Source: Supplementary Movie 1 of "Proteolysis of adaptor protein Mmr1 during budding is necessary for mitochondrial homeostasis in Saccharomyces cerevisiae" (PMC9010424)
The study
The authors study the turnover of Mmr1, an adaptor protein that links mitochondria to the myosin motor Myo2, and ask how this turnover relates to the behaviour of mitochondria when a mother cell grows a bud (the future daughter cell). They compare wild-type cells with mutants, including cells lacking the ubiquitin ligases Dma1 and Dma2.

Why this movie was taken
It is the wild-type reference (strain YTK5334) for a matching movie of the dma1Δ dma2Δ mutant. Living cells express Mt-GFP, a green fluorescent protein carrying a mitochondrial targeting presequence (from F0-ATPase subunit 9), so bright signal reports mitochondria; it is shown here in greyscale. Cells were grown to log phase in synthetic complete medium and imaged repeatedly in a glass-base dish at room temperature by fluorescence microscopy. Single panel, 60 frames. The frame interval and scale are not given in the text available, and no clock or scale bar is visible in the first and last frames.

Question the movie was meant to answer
How are mitochondria shaped and positioned in wild-type mother cells and buds, and how, if at all, does this change over time?

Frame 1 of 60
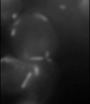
Budding yeast cannot make mitochondria from scratch, so each bud must receive some from its mother. From other work, the adaptor Mmr1 on the mitochondrial surface binds the motor Myo2, which walks along actin cables toward the bud and pulls mitochondrial tubules through the neck. Other tethers, such as Num1, hold a share back at the mother's cortex [PMC5766657], and fusion and fission keep reshaping the network. Motor and cargo must also let go after delivery; the study asks whether Mmr1 turnover, possibly through the ubiquitin ligases Dma1 and Dma2, matters for this. This wild-type cell sets the normal pattern.

At the start, mitochondria marked by Mt-GFP lie as separate short rods and tubules. In the large rounded upper cell they follow the periphery, leaving the interior, probably largely vacuole, nearly empty, as expected for cortical mitochondria. Two small pieces touch at one point on its lower edge, where a dim bulge barely shows against the background. This may be a small bud, with mitochondria already gathered at its base, but its outline overlaps the cell below. That lower cell, holding a straight rod and a short, bright element, is rounded in its own right and more likely a touching neighbour. Pieces that look separate may connect outside the focal plane, and one frame cannot show transport.

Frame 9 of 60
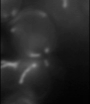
The upper cell is growing a bud, and a first mitochondrial piece appears at the bud's base. The dim bulge beside its lower edge becomes a distinct rounded outline by about frames 4 to 7 and keeps moving outward, reaching roughly half the upper cell's diameter. The small piece at this site first joins the upper cell's nearest rod, as brief fusion or contact would produce. At frame 7 there is instead one piece on each side of the junction, and over the next two frames the bud-side piece shifts deeper. Pulling by Myo2 followed by fission would explain this, although the crossing itself is not seen and the piece could have come into focus. From other work, mitochondria enter while buds are still small [PMC8627559].

The pieces along the upper cell's far rim shift only slightly, consistent with cortical tethering, although tethers are not labelled here.

In the lower cell the straight rod swings, folds into a compact form, then extends into one curved tubule ending in a bright tip where the short element was. End-to-end fusion is likely, but a tubule tilting into focus could look the same. This cell keeps its own rounded outline, so its remodelling is probably that of a neighbour.

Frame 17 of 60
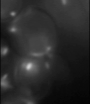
The bud enlarges to roughly 0.7 of the upper cell's diameter, but its mitochondria still amount to one small piece near its base. That piece keeps its place while the bud surface advances well beyond it, so the organelle is not following the growing tip, at least in this focal plane. At frame 16 the upper cell adds to it: a strand from the rim piece reaches across the junction and lines up with the bud-side piece, and a faint remnant remains at frame 17. Myo2 pulling a second tubule through the neck would look like this, though overlap in depth could too. In the upper cell itself, the rod nearest the junction forms a continuous arc with its small neighbour, separates, and joins again, consistent with repeated contact or fusion and fission.

One mitochondrion at the upper cell's far rim slides along the cortex and then fades, while a long arc flashes into view on the adjacent rim for a frame. Cortical attachment there allows sliding, and some tubules lie just outside the focal plane.

The neighbouring lower cell gathers its mitochondria into a compact form. The long tubule kinks with its bright tip held in place, then its tail disappears, leaving two spots, a hook and finally one intense body with a blurred halo. Folding would explain this, but a tubule turning end-on would also stack its signal.

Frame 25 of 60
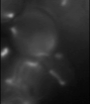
Mitochondria now move deeper into the bud while more appear at its neck. The piece that sat at the bud's base blurs, shifts inward and lengthens into a curved rod by frame 22; it then shortens and lengthens repeatedly, ending long and pointing toward the bud's far pole. Motor pulling would produce the inward shift, but tilting through focus probably explains part of the length change. At the junction a short piece appears, extends into the bud, and briefly lines up with the upper cell's rim rod and a newly visible side tubule, as if forming one strand. It then sits as a separate spot just inside the bud. Myo2 pulling through the neck, followed by fission, would fit, and overlap in depth remains possible because the neck itself is not resolved. In-focus mitochondrial signal in the bud rises about fivefold over this interval, mostly as the curved rod appears, so the gain mixes arrival with better focus.

The upper cell keeps rods near the junction and on the side rim, and its faded far-rim tubule returns for a frame, so it has not emptied into the bud.

The lower cell's compact mitochondrion quickly opens into an arched tubule along its edge, so that clustering was transient.

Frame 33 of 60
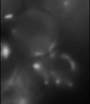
A mitochondrial strand now runs from the mother into the bud, and the bud then carries a long tubule of its own. At frame 26 the strand links the upper cell's rim rod to the junction piece. At frame 27 it branches, with one arm inside the bud's edge and another running down the bud's near side to join the deeper rod. One frame later the arms form a single C-shaped tubule lying clear of the upper cell. Fusion inside the bud and fission at the neck would explain this sequence, although a connection leaving focus could mimic the break. The C then opens into two pieces, as expected from fission; the outer one becomes an arc along the far rim and the near one breaks into spots.

The upper cell's rim rod fades around the time the strand and C appear, then returns in place, so that rod was not simply handed over. A new small piece at the junction by frame 33 could be another mitochondrion entering. In-focus mitochondrial signal in the bud now exceeds that in the mother, which fits net delivery, with focus as a caveat. Mitochondria stay spread through the bud rather than piling up at one pole.

The neighbouring lower cell's arched tubule compacts, stretches and rounds up again with a faint beaded tail, so compaction there is recurrent.

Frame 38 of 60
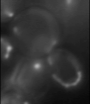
The bud links its mitochondria into one long tubule around its cortex, then parts it again near the neck. A tubule grows along its near side while the outer arc approaches from the opposite side; they join at the far pole into a nearly continuous U, as end-to-end fusion would produce. A gap then opens near the neck, leaving a short piece there and most of the U in place. Fission is likely, though a segment leaving focus would look similar.

Before the U forms, a strand from the mother's rim again reaches into the bud, first from the rim rod and then from its neighbour, so entry is repeated. By frame 38 about three quarters of the in-focus mitochondrial signal of the pair lies in the bud, compared with about two thirds at frame 34. This fits net delivery, but the bud's network also lies better in focus, so the true share is uncertain. The mother's rim pieces briefly form one arc, so some mitochondria stay behind.

The bud's mitochondria reach its far pole without compacting there, as expected if they are released from Myo2, although neither Mmr1 nor Myo2 is visible. The lower cell's mitochondrion again stretches out and rounds up.

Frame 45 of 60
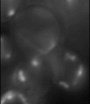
The bud's network swings from joined back to divided: the long U-shaped tubule becomes separate pieces spread around the cortex. A gap first opens near the far pole and closes again. The tubule then thickens there, as if folding or overlapping, and shortens into a stout rod beside a thin hook. These separate into two pieces, probably by fission, and a third appears along the outer edge nearer the mother. That third piece may only have returned to focus, since a faint arc lay there before. The thickening at the far pole lasts about four frames, so Myo2 or a tip anchor might hold mitochondria there briefly, but it does not keep them.

The short piece at the neck and the near-side arm of the U fade into a blurred band along the bud's near side, which remains through frame 45. That arm has therefore probably moved out of focus rather than been lost, and the break-up is less complete than it looks. A thin strand from the mother's rim then briefly reaches the neck and is gone within a frame or so, while the rim tubule stays. The mother keeps its share, and the split of in-focus signal between the two bodies barely changes.

In the lower cell, the compact mitochondrion briefly stretches into a rod and rounds up again, while a second, separate element comes into view and lengthens.

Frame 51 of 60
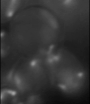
Mother and bud now keep mitochondria at their shared neck for several frames, the most sustained link yet. The mother's rim tubule first forks at the neck, one branch continuing along the bud's near side toward its far pole. That branch lasts a single sharp frame and then blurs, while a rod stays near the far pole, so loss of focus probably explains much of its disappearance. At the neck the material compacts, extends into the bud, branches, and ends as a cluster just inside it, while the mother's rim tubule is now a short stub. Myo2 pulling a tubule through the neck would explain this order. From other work, Myo2 also relocates to the neck as cytokinesis approaches [PMC10887072], so cargo could be held there instead; the movie does not label it.

On the bud's outer edge, two pieces meet, probably fuse, part briefly, then shrink to a spot. Haze around the far pole suggests that some mitochondria have left focus, which also explains why the bud's sharp signal falls at frame 51. A blurred band along the mother's rim shows that it still retains mitochondria. The bud is now almost as long as the mother is wide.

The lower cell's mitochondrion stays compact, longer than in earlier episodes.

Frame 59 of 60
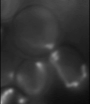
The bud rebuilds a nearly continuous peripheral network, while its mitochondria and the mother's become clearly separate at their junction. From the compact cluster just inside the neck, a tubule is sharp again along the near side by frame 53, kinks, straightens and curves round the far pole. The outer-edge spot lengthens into an arc, and the two nearly join into a U again. Fusion would fit, although the near side was never quite empty, so better focus contributes.

The mother keeps mitochondria at both ends. A tubule on its far cortex, opposite the bud, sharpens at frames 52 and 54 and is visible more softly until frame 58, consistent with maternal anchoring; from other work, Num1 and, at the mother's tip, Mfb1 provide it [PMC5766657]. Its stub near the bud swings to lie across the junction, then settles along its own cortex with a faint tail. From about frame 57 a dark gap separates this stub from the bud's cluster. Fission, closure of the neck or a connection outside the focal plane could explain it; the gap alone does not show that division has finished.

The cluster persists just inside the bud, yet the rest of the network spreads to the far pole.

The lower cell stays compact at one end, with faint signal now lining its cortex.

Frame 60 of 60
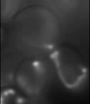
The bud joins its mitochondria into one nearly continuous U, running from the cluster at the neck around the far pole to a spot on the outer edge. The thicker piece at the far pole has evened out into a slender tubule, so fusion or redistribution along an already connected tubule would fit, as could better focus. The cluster has flattened into a short bar, with the near-side tubule leading out of it. Material at the neck thus appears connected to the peripheral network rather than isolated.

The mother's stub rounds up in place, still across a gap, so I see no transfer now. Whether the neck has closed cannot be told without a septum marker. The lower cell's mitochondrion also rounds up.

Overall, this wild-type bud has grown to about the mother's size and carries a network spread along its cortex, while the mother keeps a smaller visible share. From other work, Myo2 moves to the bud neck late in division, so cargo that was not released would be expected to gather there [PMC10887072]. The spread network fits release of most mitochondria, but Mmr1 is unlabelled, and the cluster at the neck could be a part still held.

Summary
Yeast cells inherit mitochondria rather than making them anew. From other work, Mmr1 couples them to Myo2 for transport into the bud, tethers keep some in the mother, and fusion and fission remodel the network. Only mitochondria are labelled here, and times are frame numbers.

The movie follows one bud growing from the upper cell, the mother. The bud is a faint bulge at frames 1–7 and lengthens steadily from a little under half the mother's diameter to about its full diameter by 50, while the mother changes little. One mitochondrial piece appears inside the bud's base at 7. Strands reach from mother into bud at 16, 22–27, 31–35, 43 and 46–50. The bud's mitochondria form a C at 28, a U at 37–38, separate pieces at 44–51, and a near-continuous U again by 60. A cluster lies just inside the neck from 51 to 60, and a dark gap separates it from the mother's mitochondria from about 57. The lower cell, a neighbour, repeatedly compacts and reopens its mitochondrion.

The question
The movie largely answers this. Wild-type mitochondria are mostly cortical tubules that join, part and spread. Mitochondria enter a small bud early, move deeper as it grows, and come to line it from the neck to the far pole (38, 60). A thickening at the far pole lasts only about four frames (40–43). The bud's share of the pair's in-focus signal rises from under a tenth (1–15) to about three quarters (38, 60). This fits net inheritance, although the bud's network is better focused late, and total signal also rises. The mother keeps some at its far cortex (52–58) and near the neck (60).

This fits release from Myo2 after delivery. In the matching dma1Δ dma2Δ movie, mitochondria clump in the bud, then draw back as a dense mass to the neck and into the mother. That agrees with reports that Mmr1 degradation is needed for unloading [PMC9173699]. The wild-type movie alone cannot show Mmr1 turnover or a role for Dma1 and Dma2, and the neck itself is not resolved.

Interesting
First, the bud's cluster at the neck persists for at least ten frames, facing the mother's stub across a gap at 60. Myo2 moves to the neck late in division, so part of the wild-type pool could be held there; recently entered tubules are an alternative. Confidence is low. Imaging Myo2 and a septin with Mt-GFP would test this.

Second, the first piece stays near the bud's base from about 7 to 17 while the bud surface grows far beyond it, then moves inward at 18–22. Delivery may therefore come in steps rather than track the growing tip. Confidence is moderate, because pieces above or below focus would be missed. Fast z-stacks of Mt-GFP with labelled Mmr1 would test it.

Third, the neighbour's mitochondrion compacts repeatedly at the side facing the mother (17, 27–30, 38) and stays compact from about 43 to 60. This could mark an anchoring site, or a tubule seen end-on. Recurrence is fairly certain, the cause is not. Z-stacks and a cortical-tether mutant such as num1Δ would separate these explanations.

